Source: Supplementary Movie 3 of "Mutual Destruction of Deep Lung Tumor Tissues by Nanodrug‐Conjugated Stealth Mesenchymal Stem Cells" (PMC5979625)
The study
The authors attach a nanodrug (doxorubicin on carbon nanotubes) to the surface of human bone marrow mesenchymal stem cells (MSCs), or load it inside them, and test how these cells and lung cancer cells affect each other in culture and in mice.

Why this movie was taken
It appears to be the comparison co-culture, human lung cancer cells (H1975, green) with plain MSCs carrying no drug. The MSCs are unlabelled and are stated to be not seen. In the companion movies red marks drug-carrying MSCs; what the small red specks here are is not stated, nor is the green label. Live confocal quantitative image cytometer (CQ1), one field, about 36 h of co-culture. The printed clock runs from 2 h 00 min to 1 day 11 h 30 min in the usable frames, about 30 min apart judging by the frame count. Scale bar 50 µm.

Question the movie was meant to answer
What happens to the number, shape and survival of the green cancer cells over time in this co-culture?

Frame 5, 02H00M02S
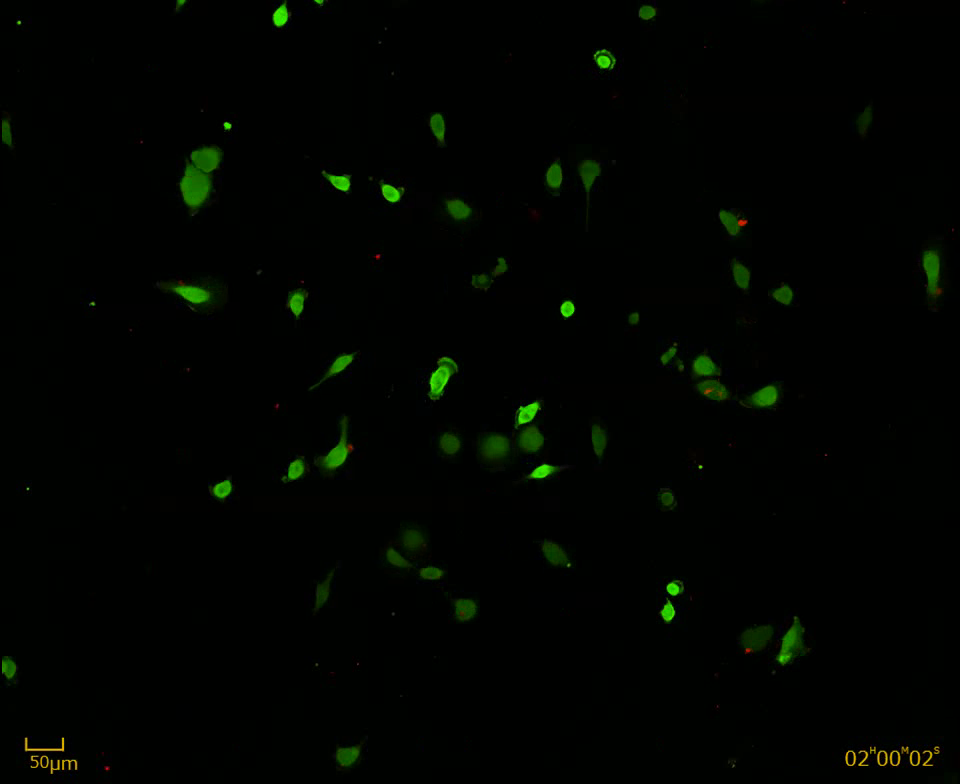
H1975 cells are lung adenocarcinoma cells (known to carry L858R/T790M mutant EGFR [PMC2538758]) that attach to the dish, crawl and divide. Here they share it with mesenchymal stem cells, stromal cells that in other work can support or restrain tumour cells. The MSCs carry no label, so the dark ground may hold stem cells, and any contact must be inferred. If this is the drug-free co-culture, it asks what MSCs alone do to cancer cell number, shape and survival, the baseline for judging the doxorubicin carriers.

The cancer cells are already dividing while they settle. A bright ball toward the lower right becomes two touching cells by 1 h, now separate. A much larger ball at upper left, round until 1.5 h, is a broad touching pair at 2 h, most simply its two daughters. A dim cell in the right-hand group, which pulled in a long spindle to round up, has just become two lobes.

The cells, in the low to mid fifties, are mostly single and look largely intact. Some are spindles or have a thin tail, one spreads a lamellipodium-like sheet, and others are still compact with a ruffled rim. A few dim, soft-edged cells probably sit above the focal plane. Lone small bright cells could be unspread, mitotic or dying. Red specks on a few cells cannot be read as drug.

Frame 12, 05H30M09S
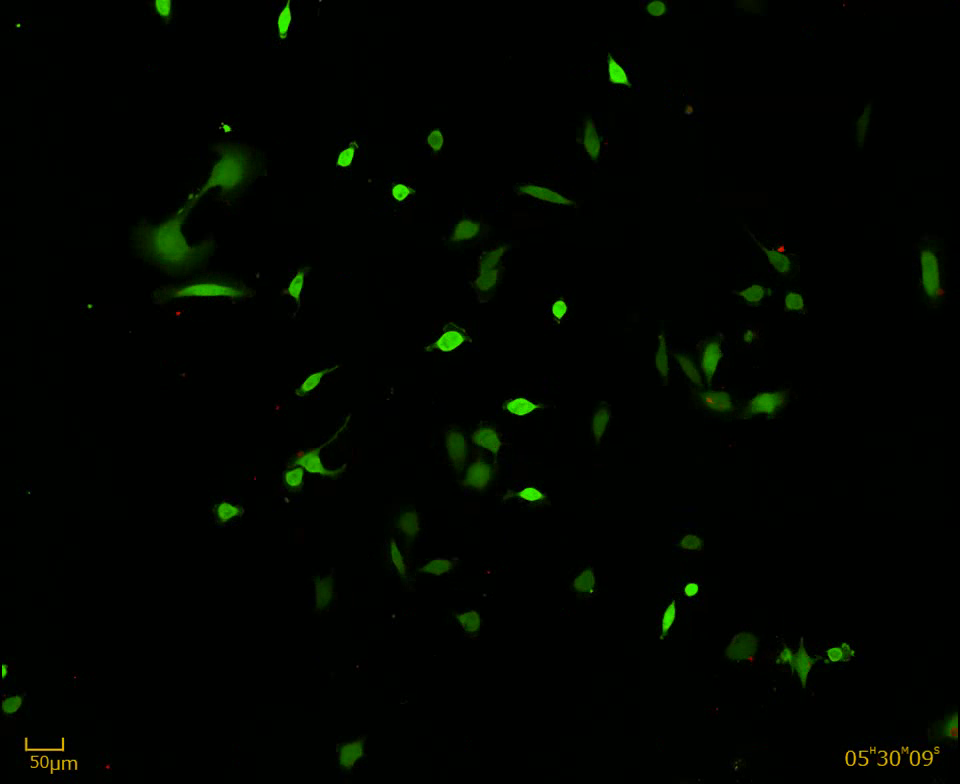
The cancer cells settle, begin to migrate and complete a few divisions, with no sign of widespread death: just over fifty remain, mostly intact. The two lobes in the right-hand group spread as separate spindles by 3.5 h, and a dim, lobed cell in the upper centre resolves into two flattened neighbours by 4.5 h. At lower right, a round cell beside the star-shaped one may also split at 3.5 h, but the cluster overlaps too much to be sure.

The large pair at upper left moves apart and spreads broadly, yet a thin, beaded strand, at most a few micrometres wide, still links the bodies. Since they came from one ball, this is probably a late intercellular bridge, with retraction fibres possible.

The blurred trio near the centre flattens into angular shapes, supporting loosely attached cells still spreading, and the ruffled cell near the top becomes a spindle. Another cell's sheet appears on different sides in turn, so its actin-driven protrusion has not settled on one front.

A few small bright cells stay round for 3.5 hours, long for ordinary mitosis, so poor spreading or stress is likelier. One lumpy cell emerges beside the star-shaped neighbour; whether it is blebbing or ruffling is unclear. Any MSC influence remains unseen.

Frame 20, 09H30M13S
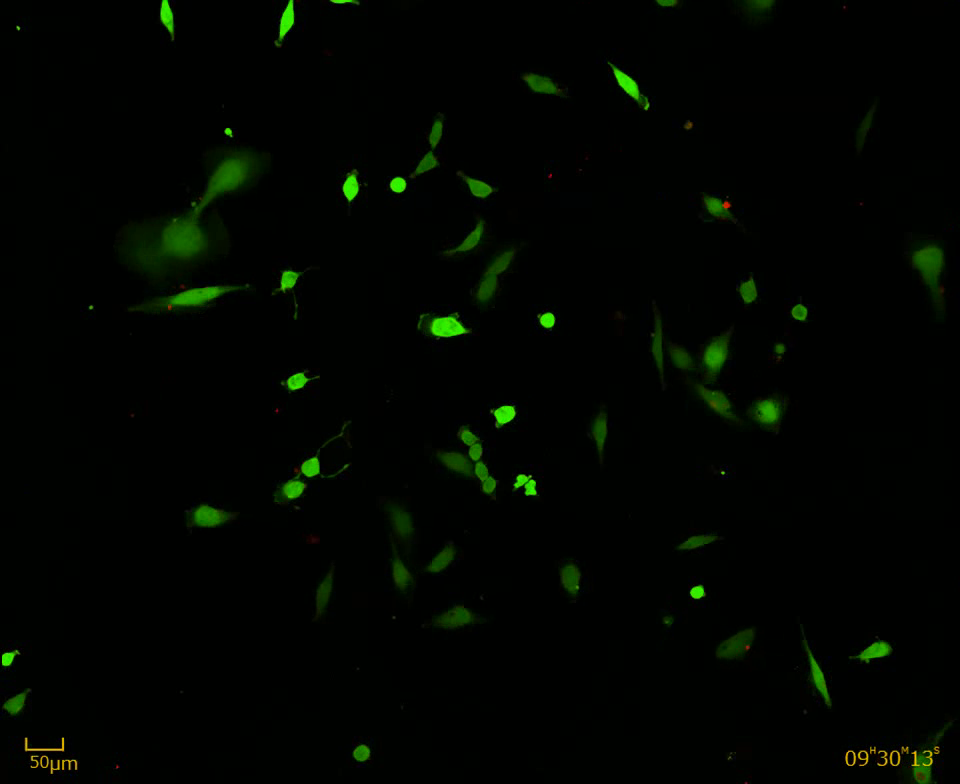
The cancer cells now both divide and die, so this is a proliferating population with some turnover. Two of the central trio round up at 8 h and become four small bodies in a row by about 9 h, and a cell nearer the top, round by 7 h, is two touching daughters at 8 h. Rounding, presumably from cortical tension as adhesions loosen, gives the spindle room, and the upper daughters begin respreading within an hour. Rounding alone does not prove division: other cells round and respread as one.

One bright spindle toward the lower right, a daughter from the first hour, shrinks, turns lumpy by 7 h and fades to a faint remnant by 8 h, which suggests apoptosis although no death marker confirms it. Its sister stays round but intact, so the two have different fates. Near the trio, another bright cell, round for about two hours, suddenly becomes lobed; violent blebbing during division or apoptosis are both possible. Whether MSCs contribute is unknown.

The strand between the large upper-left bodies thickens to roughly 10 µm instead of being cut, so abscission may be failing. The lumpy cell questioned earlier becomes a spindle, so its irregular edge was probably ruffling or reversible blebbing.

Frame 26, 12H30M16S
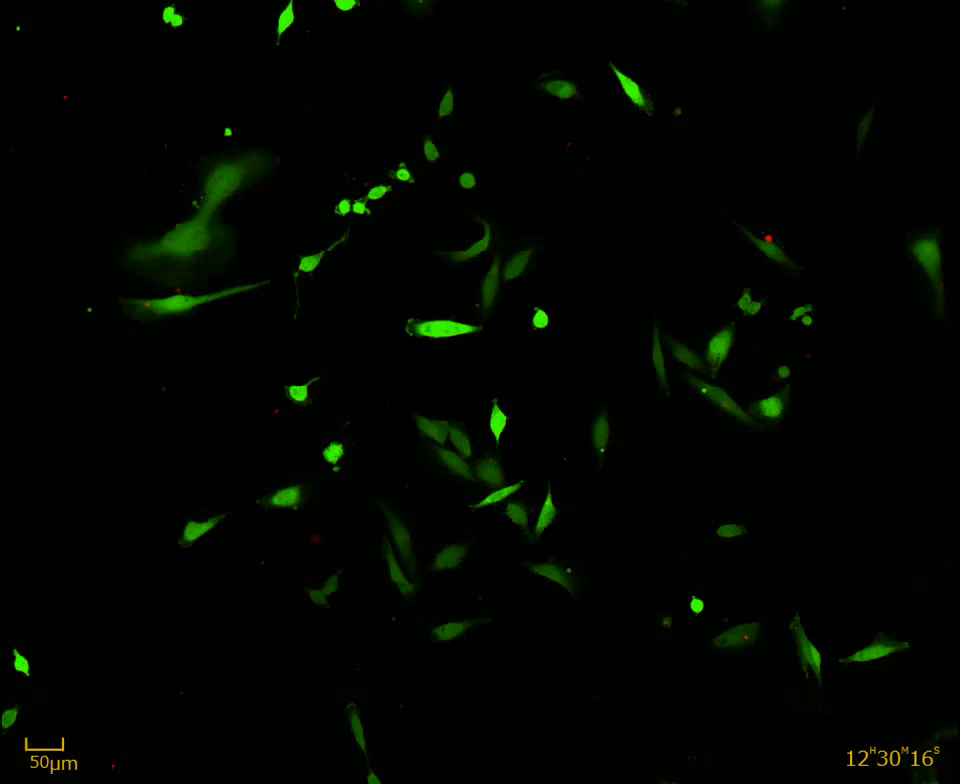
The cancer cells enter a wave of division, and births now clearly outpace losses: numbers rise to the mid-sixties. Two neighbours below the upper group divide in turn, by 10 and 12 h. Pairs also form at the top left and lower left, a cell at the bottom divides at about 11 h, and both round cells above the right-hand group split, at 12 and 12.5 h. Time spent round varies widely. Some cells go from rounding to daughters in about an hour; others were round for two to four hours first, through slow mitosis or because they were poorly attached beforehand. Whatever the unseen MSCs do, they do not block division here; recovery after plating may explain the burst.

The lobed body beside the trio respreads as two healthy spindles by 11 h, so its lobing was a violently blebbing division.

At upper left, the bridge between the large bodies widens from about 10 to 20 µm. The two appear to be flowing back together, as in cytokinesis regression, which yields binucleate cells elsewhere [PMC4891019].

The left-hand cell with long branched processes retracts them by 10.5 h, then stays round and lumpy for two hours: stress, early death or stalled mitosis. One bright round central cell still neither spreads nor divides.

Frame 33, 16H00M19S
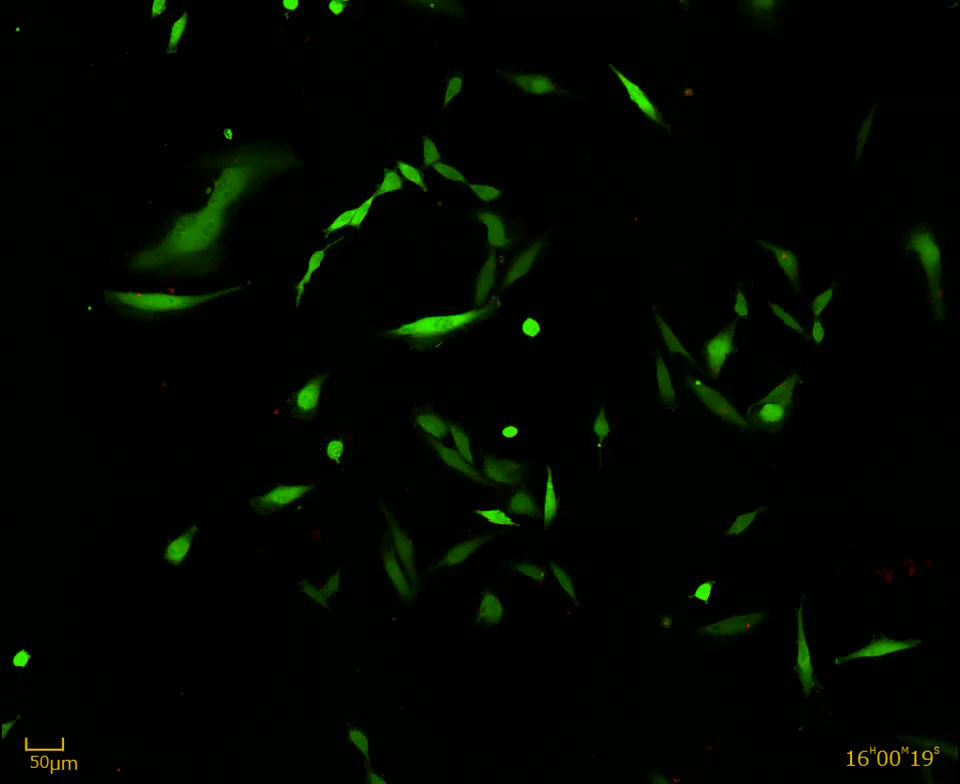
The cancer cells move from dividing to rebuilding their attachments, while a few more divide. The earlier daughters flatten and elongate over one to three hours, and those in the upper group now form an arc of spindles touching tip to tip. The compact cell at the arc's right end becomes two by 13 h, and a spindle below the central group rounds around 14 h and is two by 14.5 h. The count nears seventy, so growth continues beside the unseen MSCs.

At upper left, the two large bodies complete their reunion: the waist between them widens to about 27 µm and by 16 h they are one long cell. A division that began before 2 h has therefore probably failed at its last step, leaving one binucleate, tetraploid cell, although nuclei are not labelled and cell fusion would look the same.

A bright spindle in the centre rounds at 13 h and breaks into lobes at 14 h, but shrinks to one small body by 16 h instead of respreading. This suggests apoptosis, perhaps during a failed mitosis, though a detached daughter could look similar. The lumpy left-hand cell sheds fragments and contracts, favouring early death over stalled mitosis.

Prolonged rounding need not be fatal: a bright round cell at lower right starts spreading, while the one near the centre stays round.

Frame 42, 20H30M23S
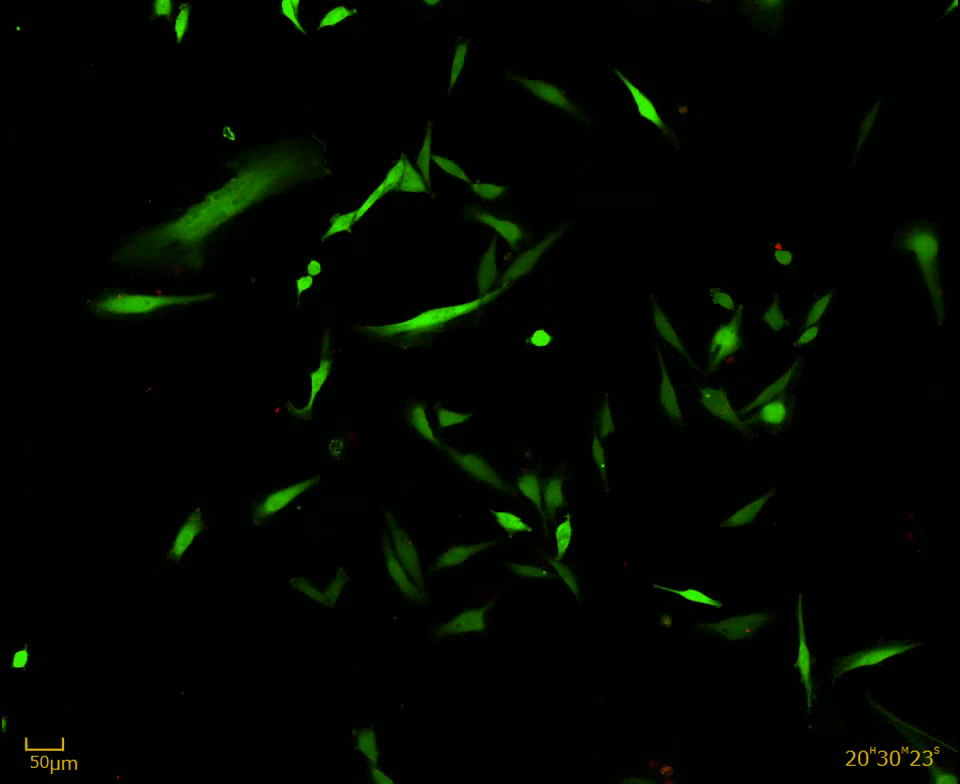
The cancer cell population grows more slowly, at about seventy, as a few births are partly offset by deaths. The tailed spindle right of the central group rounds at 16.5 h, is two-lobed at 17 h and elongates as two cells by 17.5 h; the spindle at the arc's lower left rounds gradually, keeping one thin tail, and splits by 20 h. Two bright cells at the upper field edge, round at about 15 h, each appear as a pair by 16.5 h and then spread, probably two further divisions.

Two doubtful cells now look dead. The contracted, lumpy cell left of the central group loses almost all its fluorescence between 17 and 17.5 h, leaving a grainy shell. Such abrupt loss suggests membrane rupture and leakage of cytoplasm, probably secondary necrosis after apoptosis. The small body left by the failed central division persists to 18 h and is gone by 19 h, strengthening the apoptotic reading.

The lower-right late spreader becomes a spindle, while the persistently round central cell extends only short points. In the right-hand group, one cell rounds by 18 h and stays dim and round, perhaps stressed. No MSC contribution can be identified.

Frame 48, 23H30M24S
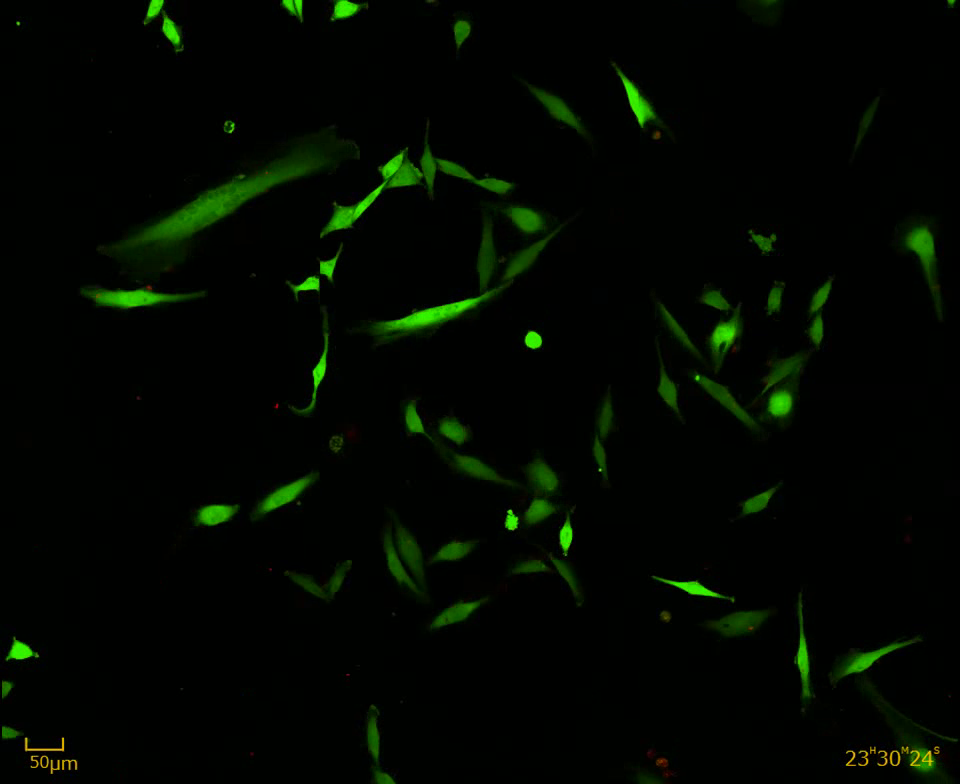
The cancer cells pause in their growth: no new division can be followed, earlier daughters respread, and one or two cells die, so the number stays near seventy. The last pair born, at the arc's lower left, elongates within half an hour and puts out anchoring points by 23.5 h, a healthy re-adhesion (the straight cut between them is an image-tile seam).

The small round cell above the right-hand group turns lumpy at 21.5 h and is a cluster of fragments by 22 h, as in apoptosis. A bright spindle in the central group rounds abruptly at 21.5 h, stays small and is lobed by 23.5 h. Early apoptosis is likelier than mitosis, though a blebbing cell has recovered here before.

The lower-left round cell finally spreads, while the persistently round central cell retracts its points but stays intact. The giant upper-left cell, formed when the two linked bodies rejoined, polarises along one axis and lengthens to about 360–400 µm. Its size fits the doubled contents expected of a failed division, though it was oversized from the start and could also be a labelled stem cell.

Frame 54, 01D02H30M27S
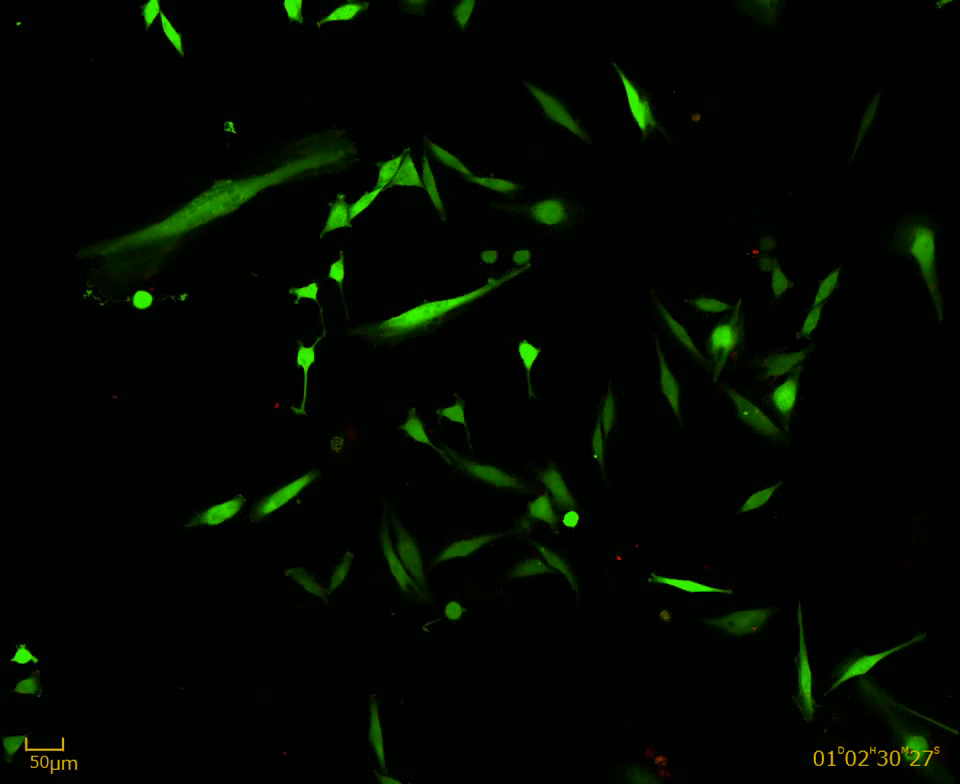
The cancer cells appear to enter a second cluster of mitotic rounding, though no split is visible yet and the number stays near seventy. The long spindle below the giant cell becomes a ball by 25.5 h, leaving beaded retraction fibres along its old outline. Two dim neighbours beneath the arc round within half an hour of each other, perhaps sisters in similar cycle phase, and a bright central spindle follows at 26 h. A dim cell below the central group has been round since about 25 h, so delayed mitosis or stress is possible.

The persistently round central cell finally becomes a tailed teardrop, confirming it was viable. Nearby cells also draw in their bodies and keep thin tails, probably contracting against lingering adhesions.

The lobed central cell dims sharply between 24 and 25 h, favouring death, although respreading could also dim it. The fragmented cell above the right-hand group leaves two faint round bodies, probably dying remains. MSC influence remains undetectable.

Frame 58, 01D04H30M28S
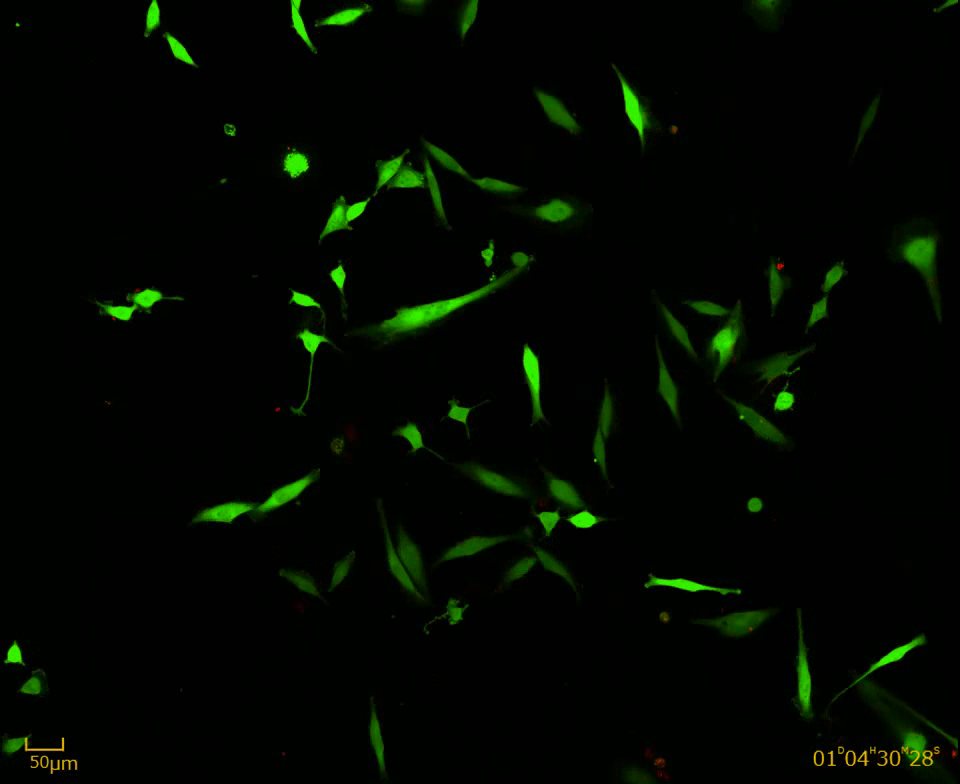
The expected wave of division in the cancer cells gives only one clear birth, and the number stays near seventy. The ball on the beaded fibres is lobed at 27 h and two cells by 27.5 h, and the daughters then extend processes along the old fibre line. In other cells such fibres keep a memory of the mother's shape [PMC7614879], so they are probably re-using her adhesion sites.

The other rounded cells vary. The bright central one respreads, apparently as a single spindle; of the dim pair beneath the arc, one breaks into lobes by 28 h, suggesting apoptosis, while the other stays round. The long-rounded cell below the central group turns lumpy at 28.5 h, which could be late cleavage, stress or early death.

The giant cell retracts within half an hour into a knobbly ball that stays unsplit for the next 1.5 hours. Coming about 25 hours after its own incomplete division, this fits mitotic entry by a binucleate cell; abrupt loss of adhesion with blebbing in a dying cell would look similar.

Two cells on the right newly round up, one in the right-hand group and one below it, while the central teardrop elongates into a healthy spindle.

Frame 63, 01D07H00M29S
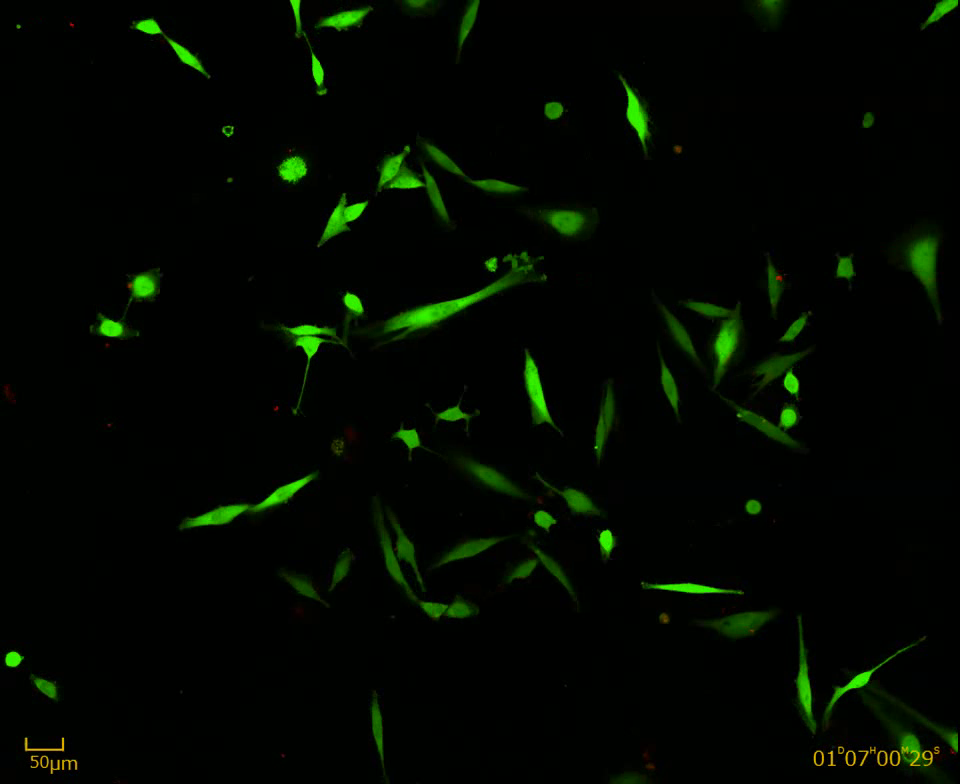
The cancer cells complete two more divisions while at least one cell keeps dying, so their number changes little. On the right, a rounded cell becomes lobed at 29 h and is two compact daughters by 30 h. Below the central group, the long-rounded, lumpy cell resolves into two bodies by 29 h that flatten and begin respreading; after about four hours round, delayed mitosis fits.

Of the dim pair beneath the arc, one is now a shrunken, granular cluster, fitting apoptosis. The other, round for nearly five hours, bursts into several lobes between 30.5 and 31 h. Apoptosis and a violently blebbing division look alike at this moment, as an earlier cell here showed.

The giant cell remains an unsplit, knobbly ball after about four hours, still about as bright as when it rounded, so its membrane is probably intact. That is long for an ordinary mitosis; a stalled division or slow death are both possible. The round cell below the right-hand group is also unsplit after nearly four hours.

The daughters from the beaded fibres draw apart and spread thin margins, with a fine strand between them. Cells near the top, upper right and lower left round up, possibly entering mitosis. MSC influence stays unresolved.

